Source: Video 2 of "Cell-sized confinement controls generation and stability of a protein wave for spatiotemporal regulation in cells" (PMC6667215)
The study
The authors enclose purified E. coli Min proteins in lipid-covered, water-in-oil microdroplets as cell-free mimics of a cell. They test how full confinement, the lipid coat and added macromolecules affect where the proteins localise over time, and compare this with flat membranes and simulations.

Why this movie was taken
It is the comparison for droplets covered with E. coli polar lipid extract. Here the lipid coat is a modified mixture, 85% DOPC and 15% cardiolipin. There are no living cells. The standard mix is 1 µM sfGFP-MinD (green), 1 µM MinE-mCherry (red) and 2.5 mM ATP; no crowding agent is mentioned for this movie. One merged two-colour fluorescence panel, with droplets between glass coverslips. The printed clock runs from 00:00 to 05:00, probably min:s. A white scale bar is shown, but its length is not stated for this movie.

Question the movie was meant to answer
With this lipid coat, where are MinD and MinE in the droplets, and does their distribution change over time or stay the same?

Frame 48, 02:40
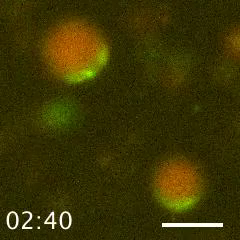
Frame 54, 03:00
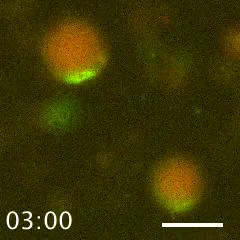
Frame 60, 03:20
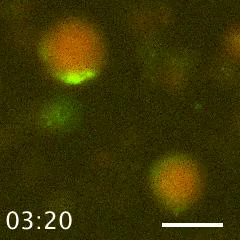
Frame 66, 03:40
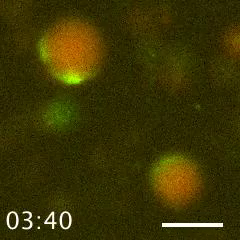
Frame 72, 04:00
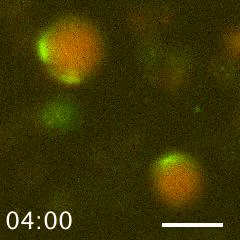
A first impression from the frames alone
The MinD wave seems to pile up before a low-binding stretch of wall, then jump across it. Seen: MinD reaches the bottom wall by 02:40 to 03:00 and stays there until about 03:40, becoming compact and very bright. The lower-left wall ahead stays dim. A separate MinD patch appears beyond it at 03:20, brightens through 03:40, and is the densest site by 04:00 while the bottom patch fades in place. Elsewhere, as at 00:20, 01:20 and 04:40, a continuous MinD band joins the old and new sites. Inference: a wall stretch that binds MinD poorly could act as a barrier, with MinD held upstream until the far side is seeded through the lumen. This would be a jump across a defect in a biological wave. The alternative is that this stretch is out of focus or carries a low-density front below detection.

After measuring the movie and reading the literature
Protein wave passes a dim wall stretch
In one droplet, on one pass, a rotating bacterial protein wave seems to stop and jump over a dim piece of wall, but it reaches the far side at its usual speed; why that wall is dim was not tested.

What is missing comes first. There is one complete crossing, in one droplet, seen in six of 16 distinct images 20 s apart. No labelled lipid, z-stack or faster movie exists here, and no other listed movie uses this lipid coat, so neither the cause of the dim wall nor a repeat can be tested.

MinD travels clockwise round the wall. At the lower left there is a real dim stretch: MinD rises by only 24-33 grey levels, while the walls on both sides rise by about 140-160. In two of 16 images bright sites stand on both sides of it, and the bottom one fades where it is. The smaller droplet in the same movie shows no split, nor do three droplets of Video 7; one of four in Video 3 does, in two of 151 images, but that one swings pole to pole.

The claimed hold-up does not survive the main test. Near and far sides reach half maximum at 169 s and 223 s, or 1.3 degrees per second; the lap average is 1.34. The bottom patch is no brighter than other sites (164 against 157-166), and its stay of 72-73 s falls within the 59-79 s of the first pass.

Several measurements lean the other way. That stay is the longest of the bright sites on its own pass, the patch at 03:40 is the narrowest in the movie, wall-bound MinD rises locally from 523 to 795, and the MinD centroid slows before its fastest step, 2.45 degrees per second, at the gap. A similar but smaller slow-fast sequence occurs away from the gap, and a centroid must step when one patch fades and another grows. A delay under about 10-20 s would be missed.

Inside the stretch, a remainder of 8-26 grey levels at 04:00, depending on the assumed blur and model, hints at a faint front. A model with no source there gives nearly the same rise times. Seeding through the lumen is therefore not excluded.

The wall is patchy elsewhere, and the left and top sites recur one lap later with correlations of 0.94-0.99; this was not tested for the gap. Wall on the right is as blurred yet lights well, so blur alone is unlikely.

In the passages and figures examined the paper neither mentions nor plots the gap. The nearest paper opened describes simulated waves meeting membrane edges. I conclude that this one crossing shows a dim wall stretch passed without measurable delay; why it is dim is unknown.

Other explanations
(1) Barrier that holds MinD, then a jump. For: slow-then-fast centroid, compact bottom patch, longest stay of that pass. Against: no delay of the far side, no extra peak, stay within first-pass range. About 8%.
(2) Far side seeded through the lumen with no delay. For: left site at 38-48 at 03:40 while 220-230 deg is 4-7. Against: a faint remainder in the gap, and old and new sites overlap elsewhere too. Not excluded; about 15%.
(3) Focus or out-of-plane wall. For: unlit edge at 220-240 deg 13.0-14.0 px, slightly wider than the 12-13 px common elsewhere. Against: 340-20 deg is as wide (13.4-14.4 px) and lights to 73-118. Blur alone unlikely; dent or tilt not tested. About 7% as sole cause of the apparent gap.
(4) Saturation, duplicate frames, off-centre sampling: 22 near-saturated pixels at 03:20 also occur at other times; duplicates removed; search band followed the edge and the gap is visible by eye. The outline shifts with MinD (rms 13% of radius, coherence 0.99), unexplained, so geometry may contribute.

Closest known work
Nearest opened: PMC6117030 (passages), simulated Min waves on flat membrane patches that speed up and turn at membrane edges, citing earlier patterned-membrane experiments. Same: wave meets a membrane boundary. Differs: flat and open, no crossing of a dim stretch in a closed droplet.
PMC9177070 (passages): artificial-cell Min waves, travelling/standing selection, stationary uneven states; no wall gap in the passages.
PMC8175580 (passages): bulk gradients couple membranes; no wall defect.
PMC5217063 (passages): rotations and oscillations in closed chambers; no gap in the passages.
PMC7842281 (passages): assay protocol; 16 images at 20 s; travelling waves 1.5-2 rounds per 5 min, against about 1.15 here.
Schweizer et al. (patterned membranes) and Zieske et al. 2016 (this lipid in droplets) did not come up in the searches and were not opened, so priority is unchecked against them.
Left as new: one description of a dim stretch in one droplet, passed without measurable delay.

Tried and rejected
Pile-up by peak, stay and total rim MinD: not supported, though patch width and stay on that pass lean towards it. Delay by half-rise: none above the sampling limit. Defocus by unlit edge width: insufficient alone. Travelling/standing mixture alone: wrong harmonic. Rise times inside the gap as proof of a front: rejected, a no-gap-source model reproduces them. Outline circling with MinD: noted, cause not pursued.

